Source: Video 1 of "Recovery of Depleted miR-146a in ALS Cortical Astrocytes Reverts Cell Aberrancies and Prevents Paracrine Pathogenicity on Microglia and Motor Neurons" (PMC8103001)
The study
The authors culture astrocytes from the cerebral cortex of 7-day-old wild-type mice and mice carrying the ALS mutation SOD1-G93A. They test whether raising the microRNA miR-146a, by transfecting its precursor or adding the compound vinyl sulfone, changes the mutant cells and their effects on motor neuron-like cells and microglia.

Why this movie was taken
It belongs to the live calcium imaging set. From the order in the text it should show untreated wild-type astrocytes before any glutamate is added; the file carries no caption or label, so genotype and condition are inferred. Cells were cultured for 13 days, loaded with the calcium dye Fura-2, perfused with artificial cerebrospinal fluid and viewed with a 40x objective. Colour codes the 340/380 nm ratio; a higher ratio means higher intracellular calcium. The colours are not separate markers, and blue is not stated to be a nuclear stain. One field. Image pairs were recorded every 250 ms and the baseline period lasted 5 min, but the movie's playback timing is not given. No clock or scale bar is visible.

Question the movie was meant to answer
What are the level and pattern of intracellular calcium in these astrocytes without stimulation, and do they change over time?

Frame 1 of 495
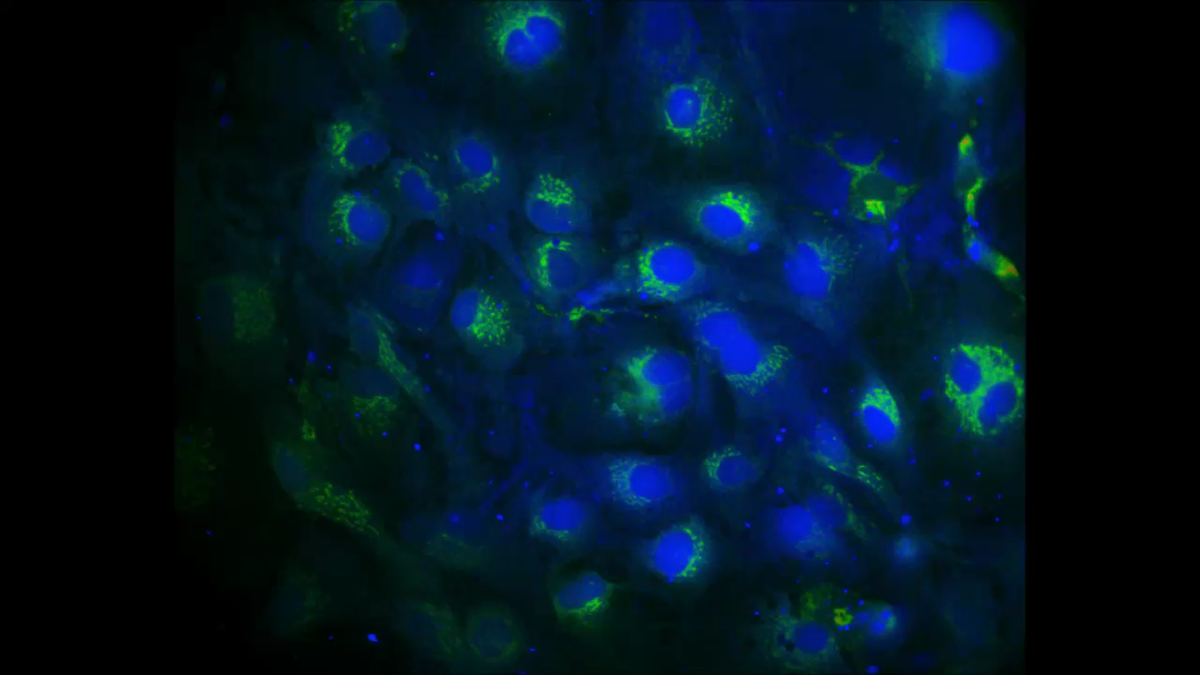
These cortical astrocytes, inferred to be untreated wild-type cells, are close to calcium rest. Astrocytes normally keep cytosolic calcium near 100 nM by pumping it out of the cell and into the endoplasmic reticulum (ER). Glutamate receptors can release that store through IP3, and gap junctions and ATP can spread the rise to neighbours. Fura-2 reports this balance as a ratio, which largely cancels differences in dye loading and cell thickness. The baseline will test whether the cells signal spontaneously before glutamate, the reference against which SOD1-G93A cells can be judged.

In this frame the flat, broad cells share a low ratio across the nuclear region and thin cytoplasm, and no cell is raised throughout as it would be in a calcium transient. Higher ratios are confined to granules and short threads clustered beside or around the nucleus, including in a cell with two nuclei. Their form suggests mitochondria, ER or other organelles that trapped the dye, so they probably do not report cytosolic calcium. The highest ratios lie in a few slender processes and a small ring-shaped body near a rounded cell; these could be microglia, stressed cells or debris. One frame cannot show whether any of this is changing.

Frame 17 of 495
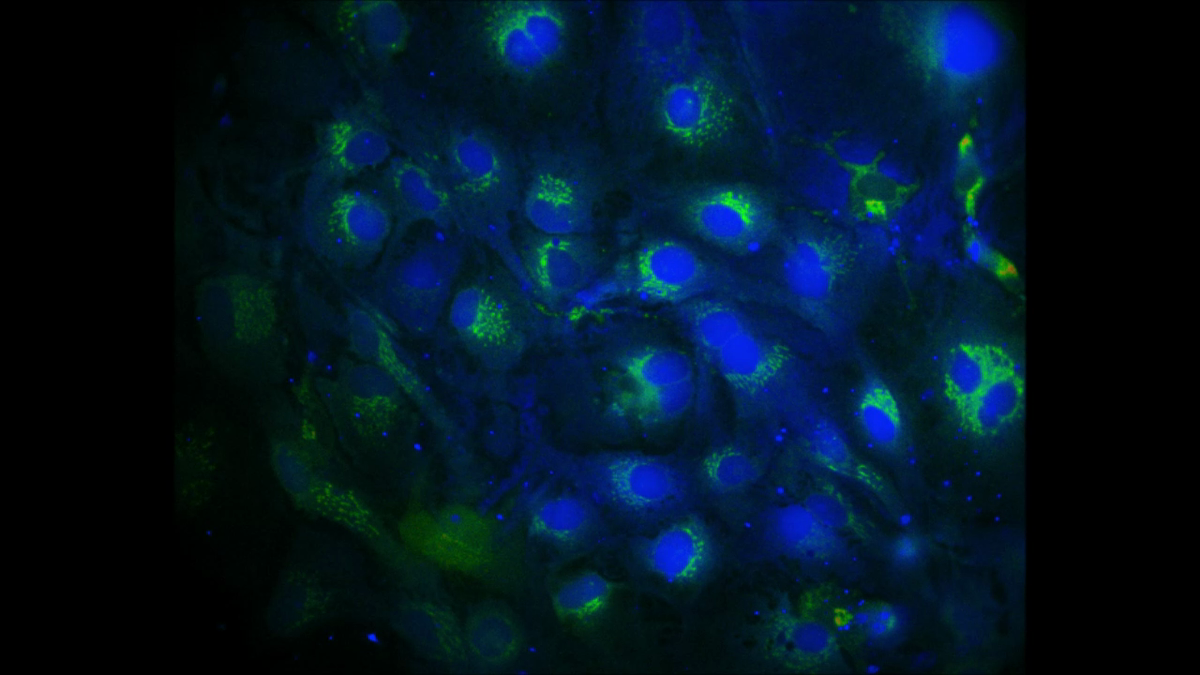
One astrocyte has fired a spontaneous calcium transient while the rest of the culture stays near rest. The cell, beside the tapered end of an elongated neighbour, still had a low ratio at frame 12; by frame 17 the ratio has risen across its soma, including the nuclear region. This is what cytosolic calcium would do, since it passes freely through nuclear pores, and it differs from the granules and threads in other cells, which have kept their pattern. That supports the earlier view that those structures are mostly organelle-trapped dye.

In other cultured astrocytes, such whole-cell rises usually begin when IP3 receptors open on the ER and released calcium recruits more channels. That is probable here, but calcium entry, or ATP released nearby or by the flow of perfusion, could also start it. The adjacent cells have not risen, so there is no sign yet of a wave through gap junctions or ATP. Without glutamate, then, this culture is not silent.

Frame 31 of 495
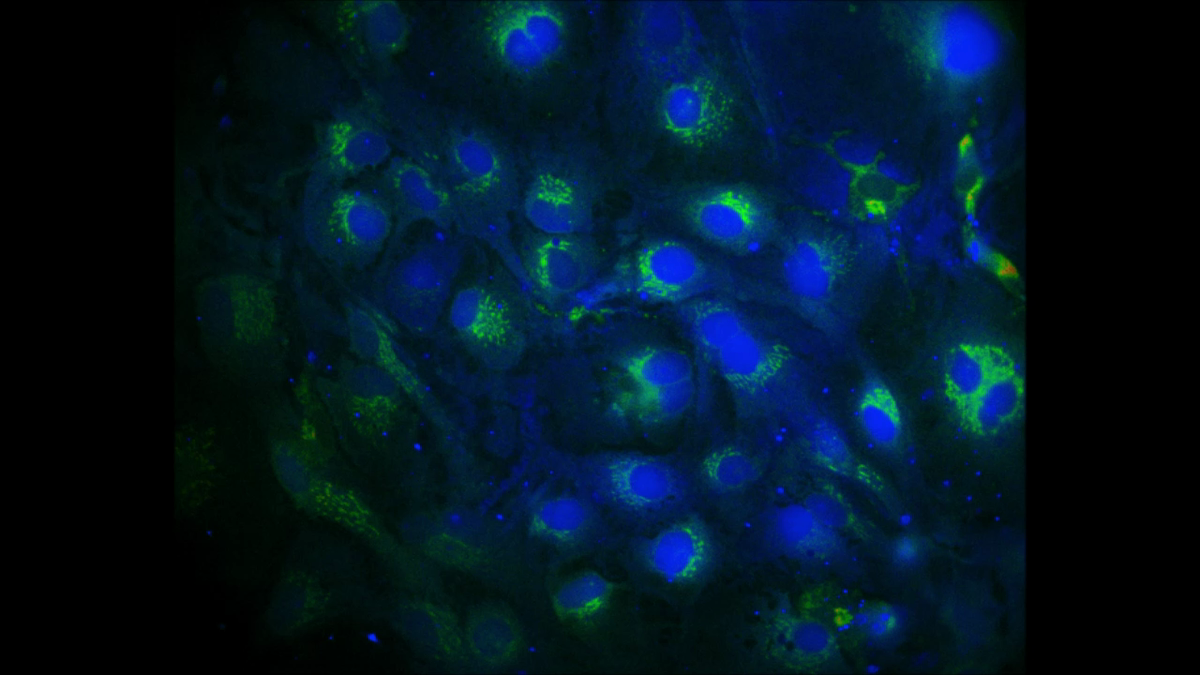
The astrocyte that fired has cleared most of its calcium and is close to rest. The ratio has fallen throughout its soma and nuclear region, leaving a small residue, about a seventh of the rise, over a patch of granules and threads like those in its neighbours. The high state fills frames 16 to 30, which hold a single recorded picture, so its true peak and speed are not resolved, and the unknown playback rate prevents converting this to seconds. Such near-complete recovery argues against membrane damage, which would usually leave calcium high or let the dye leak out.

In astrocytes generally, SERCA pumps refill the ER while plasma membrane pumps and sodium-calcium exchange expel the rest, as IP3 receptors close; that is probably what happened here. The threads that stand out again as the cytosol clears further support a separate, organelle-held dye pool.

The elongated neighbour and other nearby cells show no comparable rise, so the transient stayed within one cell, with no evidence of a spreading wave.

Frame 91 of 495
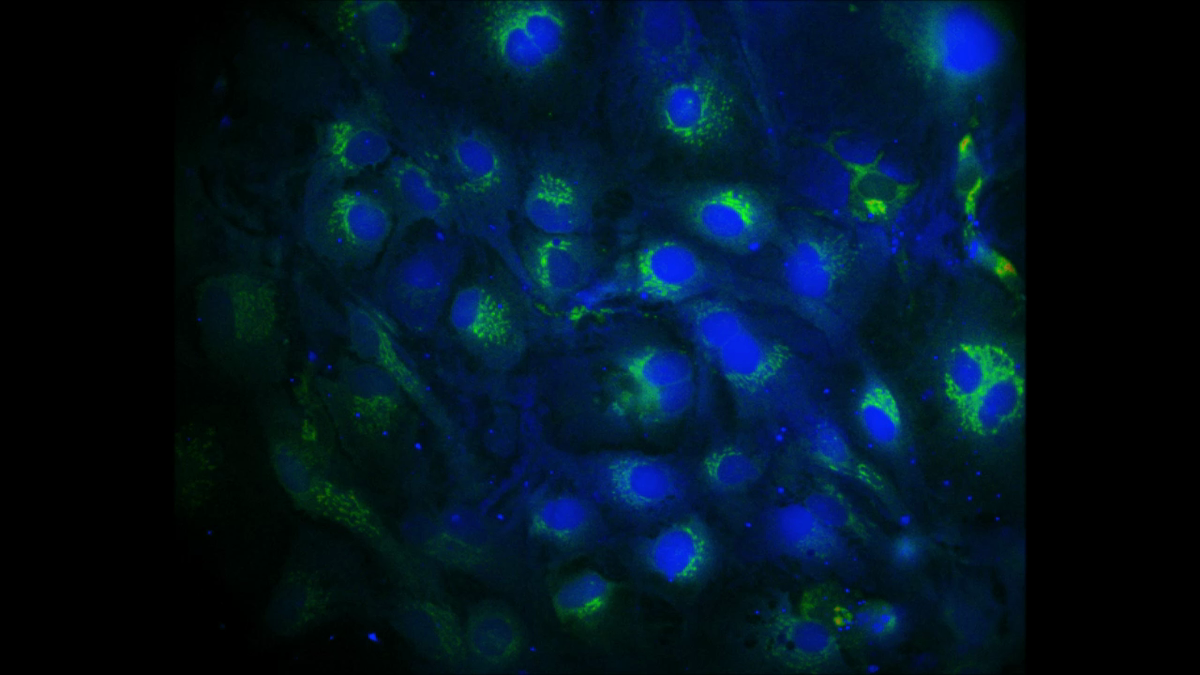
The astrocytes have stayed at calcium rest: the cell that fired lost its last residue by frame 46 and has not fired again, and no other cell shows a new whole-cell rise between frames 31 and 91. A transient as long as the first should have been caught, though a briefer one could have fallen between recorded pictures. Spontaneous firing is therefore sparse so far, with pumps and leak probably in balance in most cells. The granules and threads around the nuclei keep their ratio and arrangement, as expected of a stable organelle-held dye pool. The branched cell also keeps a raised ratio through its soma and processes, which looks like a lasting difference in cell type or dye handling rather than a transient; it may be a microglial cell.

The clearest change is in the small ring-shaped body, whose granules have regrouped into two high-ratio spots while low-ratio particles have moved in and around it. This could be vesicle traffic in a phagocytic or dying cell, or drifting debris; it is not evidence of astrocyte calcium signalling.

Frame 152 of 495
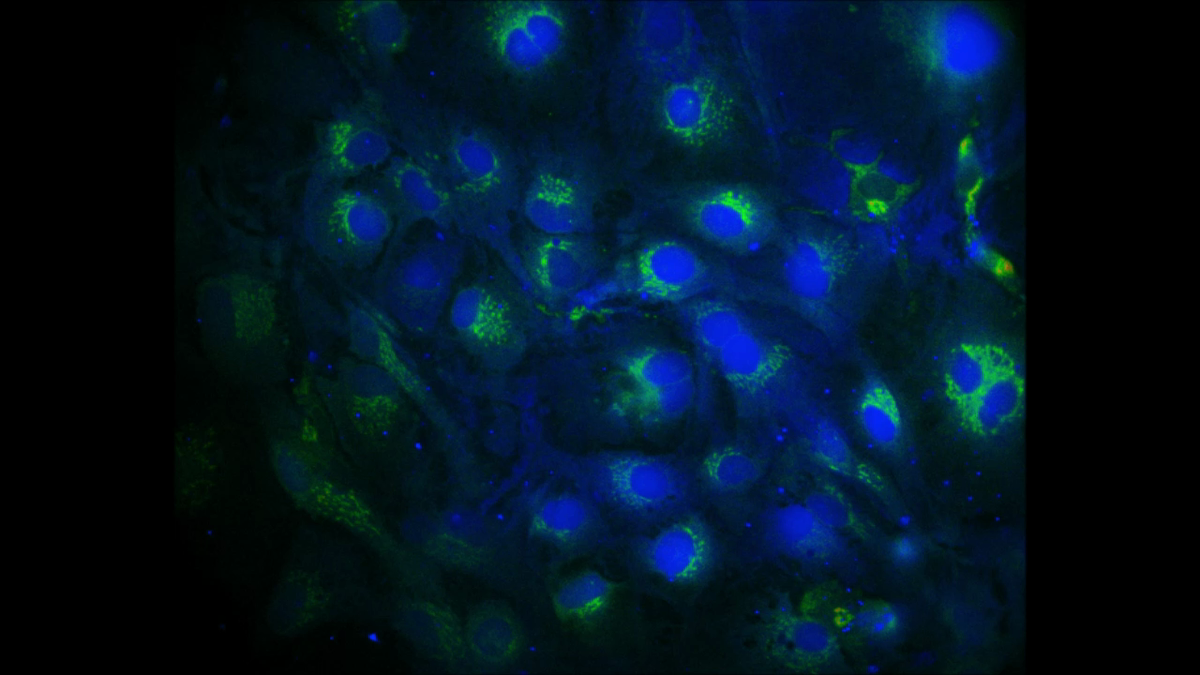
The astrocytes remain at calcium rest: no soma shows a new sustained rise together with its nuclear region, and the cell that fired earlier stays low. With one clear transient seen so far, spontaneous signalling looks sparse, although brief events or small ones in fine processes could be missed. The perinuclear granules and threads also hold steady, as before.

The activity is in the cell with lasting high ratio and branches. Its soma and bright internal cluster stay in place, but the process beside a neighbouring low-ratio nucleus changes from thin and forked to thicker and more hooked. Such remodelling, probably driven by actin, would fit a microglial cell surveying its surroundings, though shape alone cannot identify it. Its ratio does not visibly pulse as the process moves.

In the small ring-shaped body, the two spots have spread back into a ring around a low-ratio particle. This reversible regrouping fits moving vesicles, perhaps around engulfed material, but debris remains possible.

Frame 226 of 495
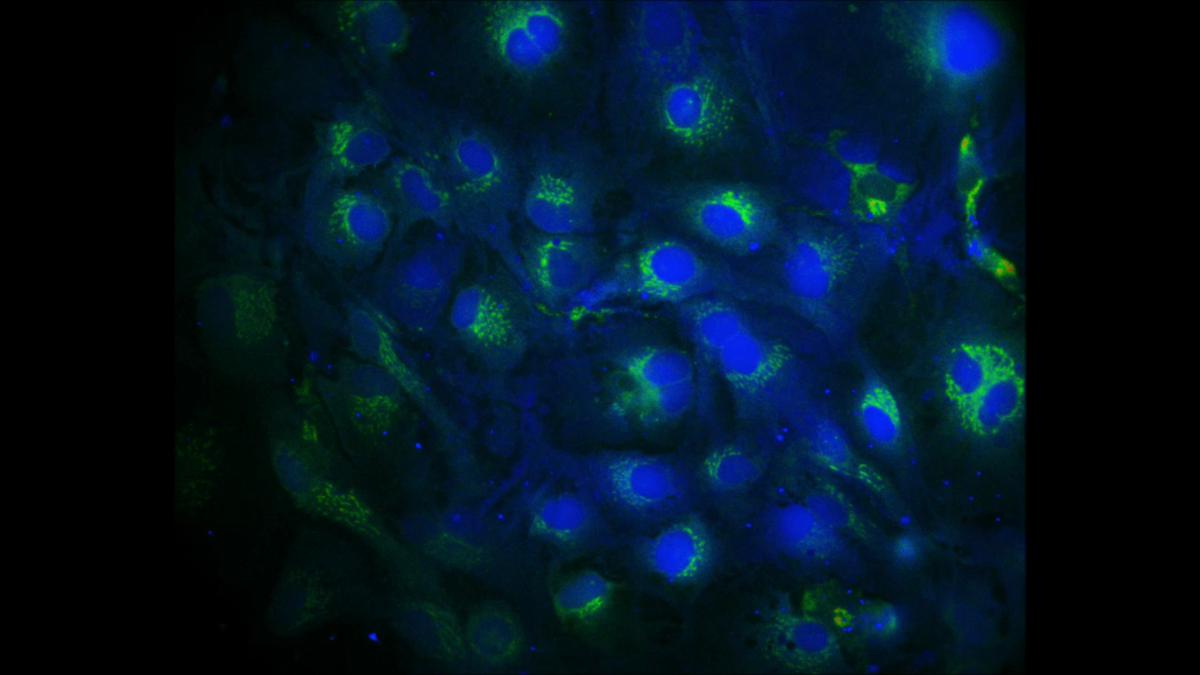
The astrocytes are still holding calcium at rest. No soma rises together with its nuclear region between frames 152 and 226, and the cell that fired early stays low, including beside its elongated neighbour. Nearly halfway through the movie, one clear transient remains the only one seen, so most of these cells probably keep pumps and leaks balanced without often reaching the threshold for regenerative ER release. The lasting low ratio also argues against gradual calcium overload from dye or illumination stress in the astrocytes.

The branched, possibly microglial cell has withdrawn a short finger that reached between two low-ratio neighbours. The finger thinned around frame 166, was a stub by frame 181 and has stayed short, while the longer process keeps roughly its hooked form. The soma ratio holds steady throughout, so no whole-cell calcium rise accompanies the retraction.

The small ring-shaped body still encloses a low-ratio particle. In the adjacent rounded cell, a low-ratio patch has faded to leave one distinct spot, and the cytoplasm around it has slowly risen in ratio. A stressed or dying cell losing control of its calcium could do this, but particle movement or a shift in focus would also fit.

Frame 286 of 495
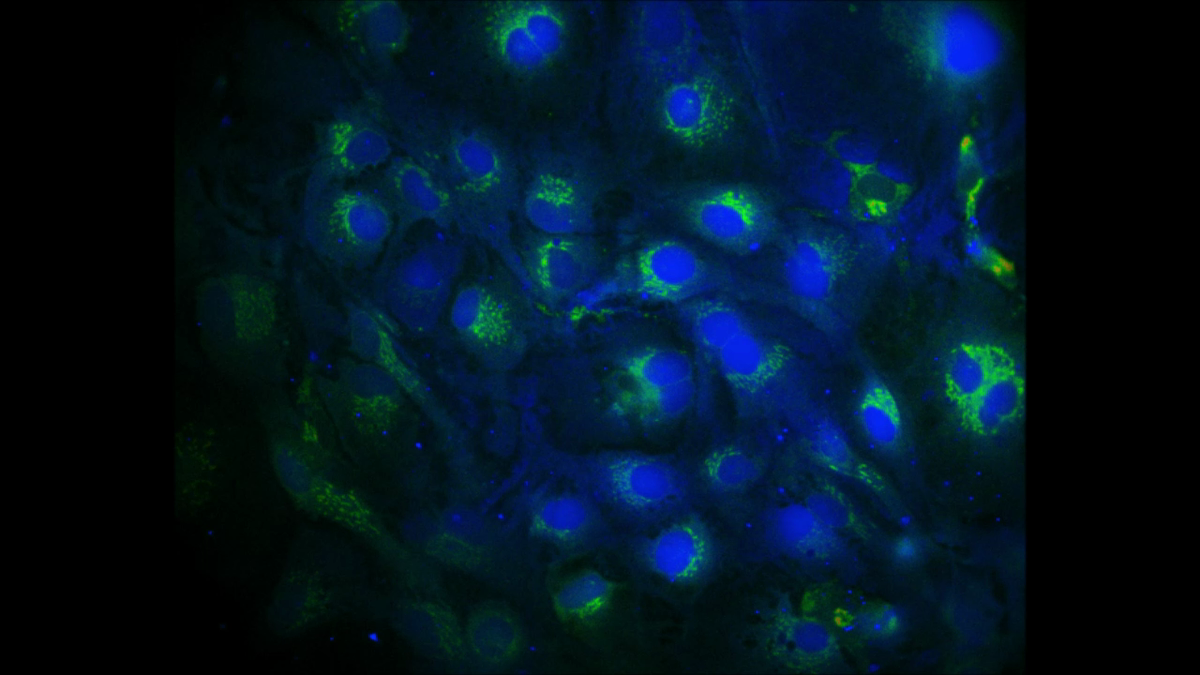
Most astrocytes remain at calcium rest past the movie's midpoint, but the cell with two nuclei is just beginning to leave it. Its thin cytoplasm and one of its nuclei have lifted slightly above a level held steady until frame 285. The lift is diffuse rather than confined to its perinuclear granules, which suggests cytosolic calcium. The dim margin of a cell cut off by the edge of the field also appears raised from about frame 271, though too little of it is visible to call a whole-cell event. The cell that fired early shows no second rise, so its transient was not the start of regular oscillations.

The branched, possibly microglial cell keeps its retracted finger as a stub and makes only slow adjustments to the hooked end of its longer process, while its internal cluster stays put. Its ratio does not pulse.

The ring-shaped body no longer shows the particle it enclosed, and the adjacent rounded cell still holds one distinct low-ratio spot. Moving vesicles, a mobile particle or a focus shift would all fit.

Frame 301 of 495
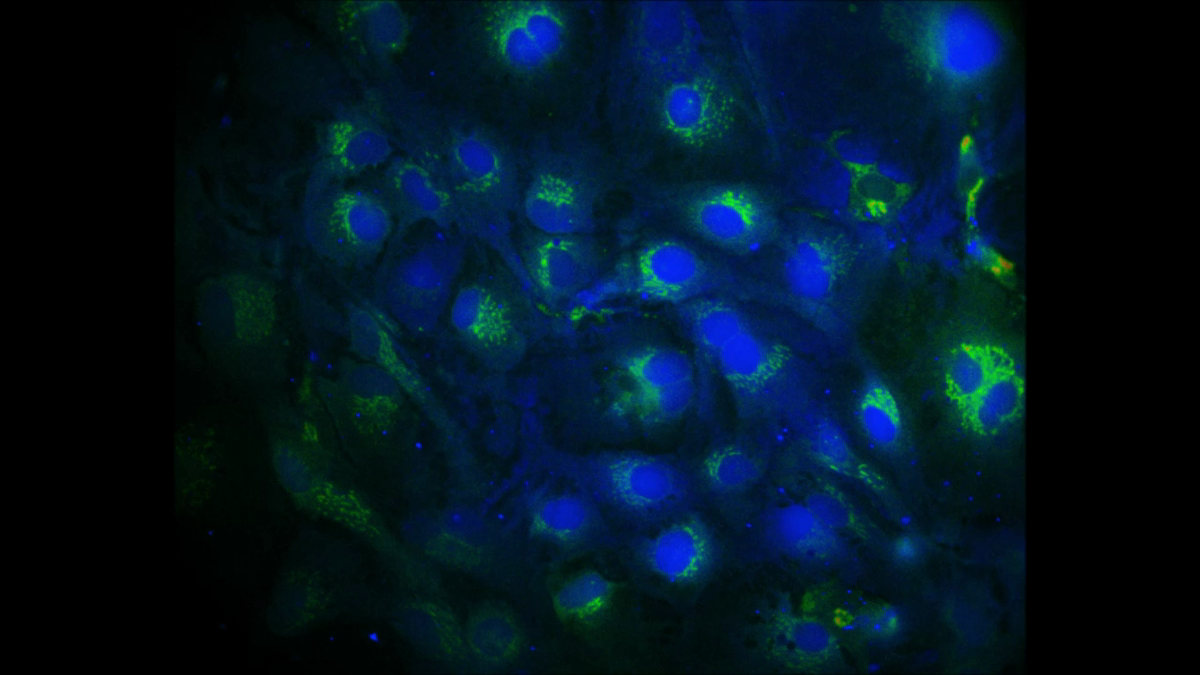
A second astrocyte, the cell with two nuclei, is having a spontaneous calcium rise. The faint lift seen up to frame 300 has become a strong one: the ratio has risen between the perinuclear granules, through the broad, thin cytoplasm around them and over the nuclei, more in one nucleus than the other. That diffuse spread points to cytosolic calcium rather than the organelle-held dye. The rise is weaker and builds more gradually than the first cell's. ER release through IP3 receptors is the likely source, with the faint onset perhaps marking local release before it became regenerative, though calcium entry remains possible.

The adjoining spindle-shaped astrocyte and the other somata stay low, and the rise stops sharply at the cell's border with it, so there is no sign of a spreading wave. The early transient therefore no longer looks unique: baseline activity seems sparse and to arise independently in separate cells. The branched, possibly microglial cell keeps its internal cluster and changes its hooked process only slightly.

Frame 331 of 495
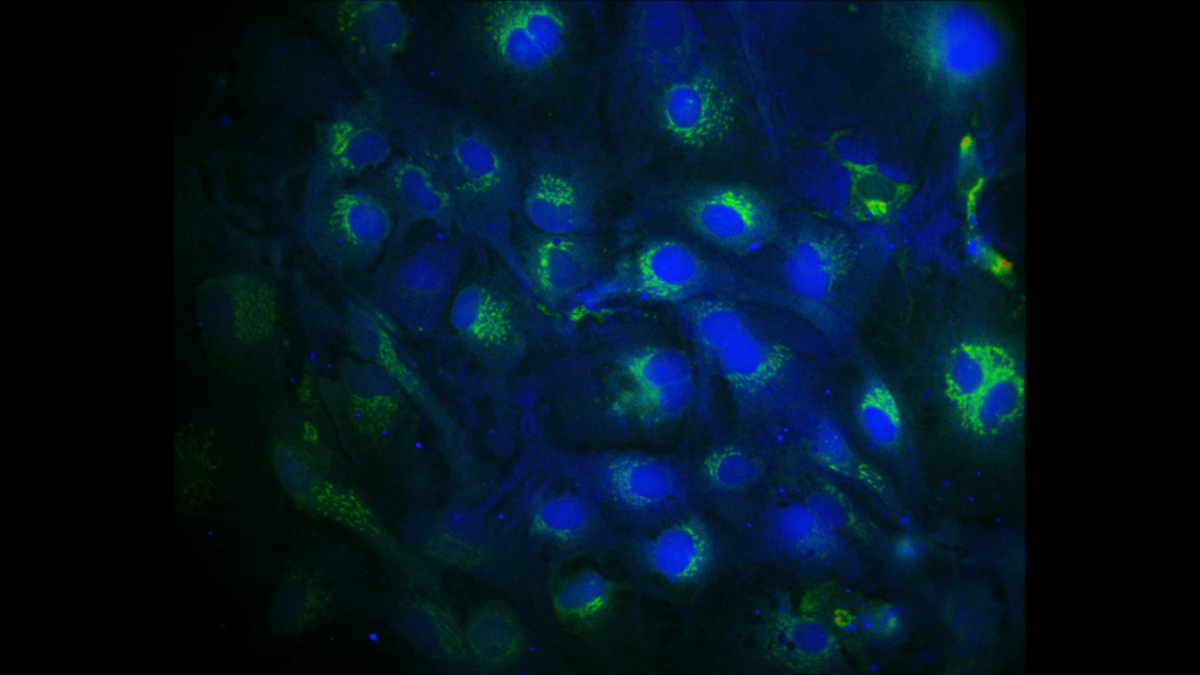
The cell with two nuclei is clearing its calcium rise. Its thin cytoplasm and nuclei stay raised through frame 330, then drop by frame 331, where about a fifth of the cytoplasmic rise and somewhat more of the nuclear rise remain. The perinuclear granules and threads keep their high ratio. The elevation spans several recorded pictures, whereas the first astrocyte's stronger transient filled only one. A weaker, drawn-out rise would fit limited ER release, perhaps prolonged by calcium entry, with pumps gradually catching up. The neighbouring spindle-shaped astrocyte stays low.

Elsewhere, a third and smaller event has come and gone. A tapering sheet of thin astrocyte cytoplasm, beside the cell whose granules ring a round nucleus, rises in frames 316 to 330 and is back to rest at 331. That nearby nucleus does not follow, so this is either a local rise or one in a cell whose nucleus lies elsewhere. It is far from the cell with two nuclei and the cells between stay low, so the two look independent.

The branched, possibly microglial cell goes on reshaping its hooked process without a pulse in its soma. Beside the ring-shaped body, one elongated low-ratio particle is replaced by a cluster of smaller ones; this could be movement or breakup, and does not establish engulfment.

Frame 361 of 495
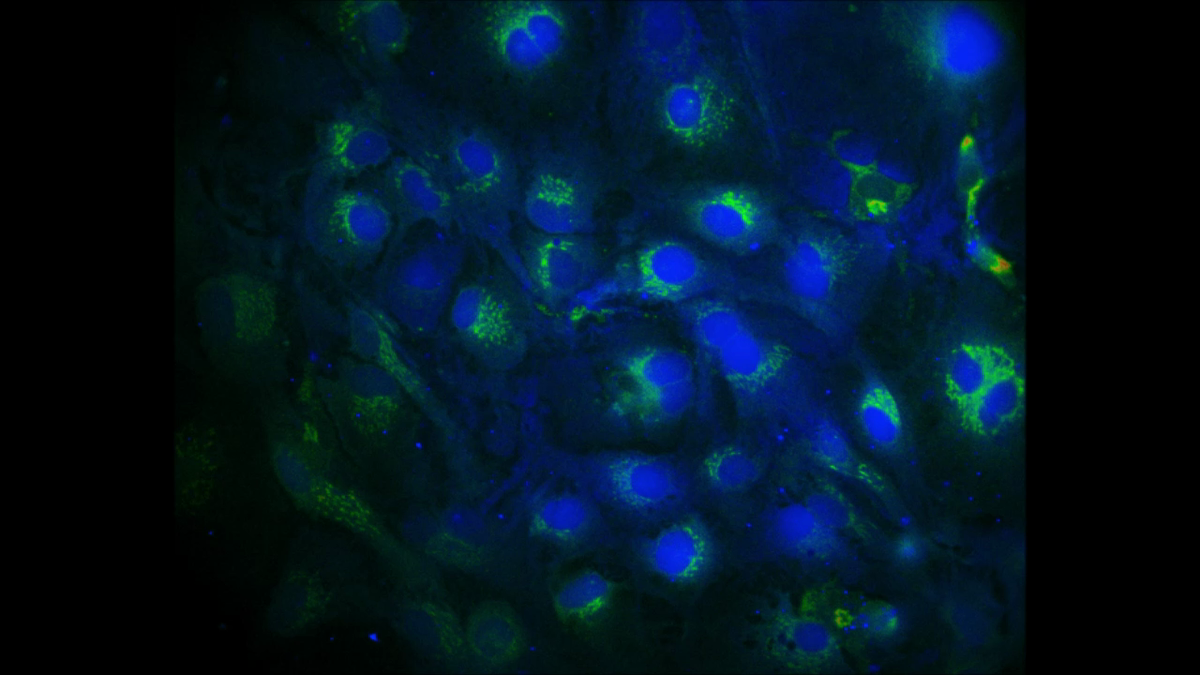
The astrocytes are back to quiet calcium rest between frames 331 and 361. The cell with two nuclei has completed its recovery: by frame 346 its thin cytoplasm and both nuclei are at the level they held before the rise, while its perinuclear granules and threads stay high. Full return after the second event, as after the first, fits intact pumps and a transient release rather than injury, and the rise has not become an oscillation. The spindle-shaped astrocyte beside it stays low.

A compact, round astrocyte at the margin of the field has drifted slightly above its earlier level in soma and nucleus, a change still too small to call a transient.

The branched, possibly microglial cell holds its hooked process and internal cluster almost unchanged and keeps its short finger as a stub, so its remodelling has slowed. Around the ring-shaped body, the small low-ratio particles have shifted and separated while the ring persists, which fits loosely held or slowly moving particles but still does not show engulfment.

